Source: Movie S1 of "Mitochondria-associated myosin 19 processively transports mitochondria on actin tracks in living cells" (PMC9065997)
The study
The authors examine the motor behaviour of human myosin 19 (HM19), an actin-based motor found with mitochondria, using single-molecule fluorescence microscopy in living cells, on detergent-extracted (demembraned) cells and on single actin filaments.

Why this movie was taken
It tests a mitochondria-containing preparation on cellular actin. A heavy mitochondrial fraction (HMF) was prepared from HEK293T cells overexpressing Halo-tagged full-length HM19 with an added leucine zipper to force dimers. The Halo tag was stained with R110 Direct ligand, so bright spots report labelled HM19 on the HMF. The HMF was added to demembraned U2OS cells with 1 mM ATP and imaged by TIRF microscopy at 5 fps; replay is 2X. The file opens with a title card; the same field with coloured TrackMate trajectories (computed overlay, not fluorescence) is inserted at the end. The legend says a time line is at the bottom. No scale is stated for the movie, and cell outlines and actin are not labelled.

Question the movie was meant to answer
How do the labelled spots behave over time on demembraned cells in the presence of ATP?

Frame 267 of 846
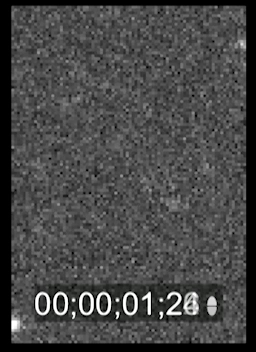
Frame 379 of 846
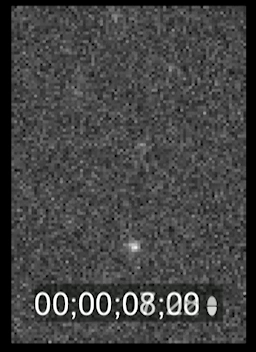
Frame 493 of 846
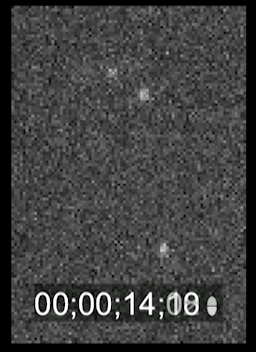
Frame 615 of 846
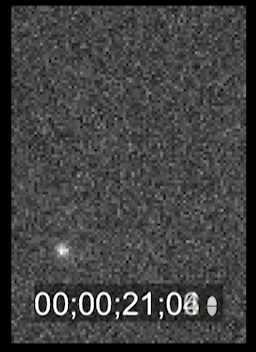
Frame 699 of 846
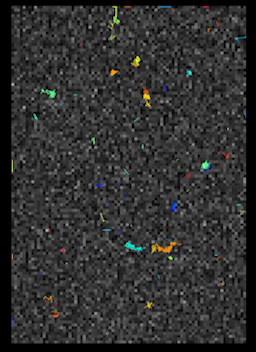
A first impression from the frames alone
The transported particle may turn onto a different track rather than simply slowing at the end of its run. Seen: through about frame 493 the particle advances almost along one axis. Between frames 519 and 559 its centre shifts sideways at least as much as forward, so measuring only along the original axis overstates the slowing. By rough reading, path speed falls to about half. The end of its computed path bends the same way. Known: actin-bound cargo carrying several motors can switch filaments at crossings. Inference: some heads catch a crossing filament, and the particle is briefly shared between two tracks and then redirected before release. A second emitter joining on one side could also displace the centroid.

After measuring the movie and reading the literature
One myosin-19 particle swerves, slows, then vanishes
In one movie, one glowing particle carrying human myosin 19 ran nearly straight along a cell's actin skeleton, swerved sideways by about 0.2 micrometre while becoming about 3.5 times brighter, then crept on at about a third of its speed and vanished; whether it changed actin track or merely rolled or tilted cannot be told, because actin was not imaged.

The deciding test cannot be run: actin was not imaged in this field, so whether a filament crossed the path is unknown. What follows rests on one particle, the only run in Movie S1 long enough to test.

The motion itself is real. I recovered 135 raw images, and the spot is linked in 88 of them until it vanishes between frames 585 and 591. Assuming 94 nm pixels and 5 fps, it travels about 1.7 um. From frame 447 to 511 it runs along one axis at about 142 nm/s. Between 517 and 549 sideways motion dominates, 85 against 30 nm/s forward. After 549 it advances at about 50 nm/s, displaced by about 0.2 um. A straight path is rejected and two changes of heading beat one (BIC 670, 201, 122), while three changes tie with two. The first reader's observation therefore holds with two corrections: the path is a double bend, not one turn, and the particle also truly slows, to about 0.37 of its speed. A neighbouring spot stays put during most of the swerve.

The cause is open. Brightness rises about 3.5-fold with the swerve, and sideways position correlates with brightness both then (r -0.88) and earlier (r -0.55, frames 357-445), though not in between (+0.26). The spot also widens. These measurements favour rolling, tilting or sinking of an extended vesicle, which I put at 0.30. A second particle joining is less likely, about 0.10: one moving emitter fits better than the two-emitter models tried, but these were simple and the core is saturated. A bend in one bundle is about 0.25; the track had already curved gently. A switch to another filament, about 0.35, is the leading single reading because the shift is directed at motor-like speed and the slowdown lasts, but it is not established.

It does not repeat: 0 of 2 other movies opened, each with one usable mover. The S2 mover went straight, and the S5 Qdot stayed on its filament, as it should.

The paper reports run lengths and speeds (Fig 2) and shows vesicles on crossing actin bundles without ATP (Fig S2). I found no discussion of turning in the passages read, although its overlay draws the bend. Turning at actin crossings is well described for myosin Va liposomes and in simulation. What remains new is a single unexplained side-step by a myosin-19-labelled particle. Imaging actin and a membrane dye together would decide it.

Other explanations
1) Rolling, tilting or sinking of an extended labelled vesicle in the evanescent field, ~0.30. For: intensity ~3.5x, r -0.88 in the jog and r -0.55 in 357-445; fitted width grows from ~3.65 px (513-525) to 4.5-4.9 (561-573), though clipping may contribute. Against: r +0.26 in 447-517, when y was flat within noise while intensity varied several-fold; y partly returns after 549 while intensity stays high. May act together with a track change. 
2) Second labelled particle joining off-axis, ~0.10. For: intensity and width rise. Against: time fits y better than a fixed mixture (rms 0.61 vs 1.33 px), though the old emitter is not required to be constant; BIC 11210 for one emitter versus 12089-12981 for two on straight paths. The noise assumed there (14) was below the measured background (17.5); rescaling by hand keeps one emitter ahead by ~300. A particle landing within a pixel or two of the cargo, or a wandering pair, is not excluded. 
3) Bend in one bundle, ~0.25. For: earlier gentle curvature. Against: it does not predict the slowdown. 
4) Drift, tracking or splice artefact, <0.03: see reference spots.

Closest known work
Nearest: PMC5461480 (opened, passages): myosin Va liposomes (350 nm, ~10 motors) at actin intersections go straight 62%, turn 33%, or terminate, with hesitation and tug-of-war. Same: multi-motor vesicle, redirection, slowing. Differs: myosin Va, filament positions known, many events. 
PMC3573032 (opened, passages): simulated cargo switching between crossed actin filaments. 
PMC5346999 (opened, passages; same laboratory): myosin X side-steps ~24 nm within filopodial bundles. 
PMC9929473 (opened, passages): Myo19 ensembles on Qdots run microns on single filaments; no switching in the passages read. 
Left as new: only a single, unexplained sideways displacement of a Myo19-labelled particle on cell actin. Searches 15, 16, 29-31, 36, 37 gave no Myo19 track-switching report.

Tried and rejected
Drift: not supported by reference spots, which cover the jog only in pieces. Repeated frames: exact repeats, raw images recoverable. Saturation: peak clips at 255 from about frame 525; refits with clipped pixels masked give the same path, but widths and intensities there are less certain. Single turn: BIC 201 vs 122. Two emitters on straight paths: worse than one free emitter. Repeat in S2: one usable mover, straight. Crossing filament: not testable. The ~71 deg heading in the jog is model-dependent and not treated as a branch angle.

